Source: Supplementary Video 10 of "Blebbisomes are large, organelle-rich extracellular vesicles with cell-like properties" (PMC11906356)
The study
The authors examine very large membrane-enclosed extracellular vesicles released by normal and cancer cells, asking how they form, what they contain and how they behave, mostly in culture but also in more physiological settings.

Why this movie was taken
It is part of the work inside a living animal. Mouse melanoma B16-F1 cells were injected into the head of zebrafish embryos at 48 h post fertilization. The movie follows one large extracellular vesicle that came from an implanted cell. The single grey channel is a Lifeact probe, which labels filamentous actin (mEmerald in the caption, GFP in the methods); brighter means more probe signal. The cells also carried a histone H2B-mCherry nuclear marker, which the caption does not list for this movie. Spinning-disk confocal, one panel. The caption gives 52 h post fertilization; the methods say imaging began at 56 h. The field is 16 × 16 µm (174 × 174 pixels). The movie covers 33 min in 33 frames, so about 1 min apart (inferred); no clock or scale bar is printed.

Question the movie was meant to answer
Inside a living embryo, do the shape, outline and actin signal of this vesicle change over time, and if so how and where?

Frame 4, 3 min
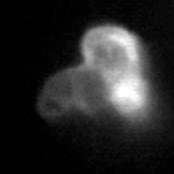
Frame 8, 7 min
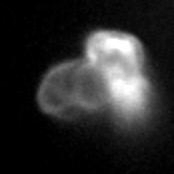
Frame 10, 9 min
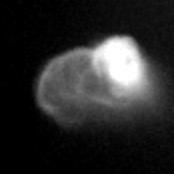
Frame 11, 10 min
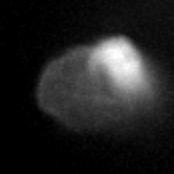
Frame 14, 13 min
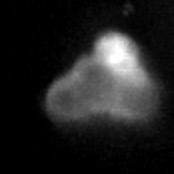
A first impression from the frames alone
An inner actin layer separates from the surface, moves inward, then the actin-rich parts collapse into one lasting cap. Frames: at 4-6 min the rounded lobe has a thin outer rim with a thick crescent beneath it and a dim gap between them. By 7 min the crescent is a thick band under a flattened top. By 9 min the band and the separate intense mass form one compact bright body. From then on, one side stays actin-rich and the other dim. Established knowledge: contractile actomyosin shells in liposomes and droplets can peel from the membrane, rupture and gather on one side. Inference: this cell-derived vesicle may undergo a similar cortical symmetry break in a living animal, with the inner layer at 4-7 min as its precursor. The notes treat the gap and the 9 min gathering as separate events. Asymmetry already existed at 0 min, so this would consolidate polarity and not create it.

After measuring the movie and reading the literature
A vesicle's bleb cycle, then bright actin gathers
In one vesicle from a tumour cell in a living zebrafish embryo, the outer edge once bulged away from an inner actin layer and fell back, as in ordinary blebbing, and later its two bright actin regions came to look like one, though a flat image cannot show whether they merged or only lined up.

What cannot be tested comes first. This is one vesicle in one plane, with no membrane dye, no myosin marker and no z-stack. Cause is therefore inferred, and merging cannot be told from stacking.

The first reader saw an actin layer peel from the surface, move inward and collapse with a second bright mass into a lasting cap. The pixels show two events, and the link between them is not supported.

The first event was followed once. A thin rim stands clear of a bright inner band only at 5 and 6 min, on 7 and 6 of 9 lines, with a gap 16–17% dimmer than the rim. As it opened, the outline moved out 0.38 µm and the band moved in 0.50 µm. A minute after the second of these frames the outline dropped back 0.67 µm, and the band had gone no deeper. Bulge and retreat held at 7 of 7 edge thresholds and 5 of 5 ray origins. The gap therefore closed because the surface came back, as in blebbing. A fixed vesicle from the same cell line in Fig. 1d has the same layout: a bleb with a thin actin rim and actin inside.

Three measurements speak against a simple bleb. The band moved inward by 0.36–0.75 µm depending on origin, which a passive leftover layer would not do. A looser scan finds layered profiles in 31 of 33 frames, mostly on the dim left side, so layers alone prove little. The later bottom bleb shows an old margin staying put along one direction only.

The second event falls between 8 and 9 min. Two main bright peaks become one, and the brightest fifth becomes nearly round for five frames. It happens in one interval, the outline changes with it, and large turns follow. The key frame has 816 clipped pixels. Against my overlap reading, the large turns come afterwards and the body stays compact for five frames. Against a lasting cap, several peaks and a dark-centred ring return before it is compact again. Polarity did not rise: up to 0.81 µm before, 0.84 at the event, 0.34–0.68 after.

The paper prints these frames in Fig. 7b and calls the behaviour characteristic blebbing; the passages read do not describe layers or a cap. The nearest opened work is Lifeact imaging of Dictyostelium blebs, with the same two-peak pattern. What is left as new is one time course in one vesicle in an animal.

My reading: an ordinary bleb cycle (about 70%), then a gathering of unknown cause. Volume imaging with a membrane dye, and myosin inhibition, would decide it.

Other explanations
1. Actomyosin shell peels, contracts and gathers into a cap (first reader), about 15% for the full chain. For: crescent inward step (5/5 origins); two maxima become one. Against: no further inward movement over the next two minutes; gap closes by edge return; the lower mass shifts little before frame 10 (y about 91→88); polarity not raised. Myosin untested.

2. Real contraction or fusion of the two bright regions at 8→9 min, unrelated to the gap, about 40% for that step. For: compact for five frames; right-side signal 840→844 thousand, but clipped. Against: one-interval jump, no intermediates. Not separable from stacking.

3. Inner band is an overlapping lobe or fold, about 20%. For: crescent joins the right margin; layered profiles are common on the left side too. Against: timing tied to bulge and retreat.

4. Drift, threshold, display or splice artefact, under 5%. Against: negligible drift at 4→6 min, 7/7 thresholds, same sequence in Fig. 7b. Clipping does exaggerate frame 10.

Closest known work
Nearest: PMC6375592 (opened at passages). Lifeact-GFP Dictyostelium: membrane moves from 1.3 to 2.9 µm, cortex peak stays as an actin scar, a second peak forms at the membrane. Same: two Lifeact peaks as the edge advances. Differs: whole crawling cell, membrane/cortex checked with a second dye, scar fades, no retraction onto it. Left as new: a time course of this kind in 1 nucleus-free vesicle in an animal, with an inward step of the inner band.

PMC11906356 (source, opened): Fig. 1d gives the static layout in a fixed vesicle; no time course of the layers.

PMC3996625 (opened at passages): droplets form polar actin caps over about 10–20 min and can detach locally and regrow cortex; artificial, no outward bulge.

PMC12139798 (opened at passages): liposome blebs start by cortex detachment or rupture.

PMC3989058 (opened at passages): review of bleb growth, cortex assembly and contractile retraction; cites Paluch 2005 on cell fragments, not retrieved.

PMC4328143 (abstract only): polarised stable-bleb cells in zebrafish embryos.

PMC12540046 (opened at passages): commentary; nothing on this in those passages.

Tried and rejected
Drift or rigid rotation as cause of the double edge: rejected. Edge threshold or ray origin as cause: rejected, 7/7 and 5/5. Gap as unique to this lobe: rejected; layered profiles in 31 of 33 frames. Polarity rise: not found. Signal balance for merging: inconclusive through clipping. Bright area above a fixed level (26.7→22.0→16.0 µm2): replaced by the brightest-20% measure. Bottom bleb as a second clear case: only one direction, weak. Replication: no actin probe in the opened movies.

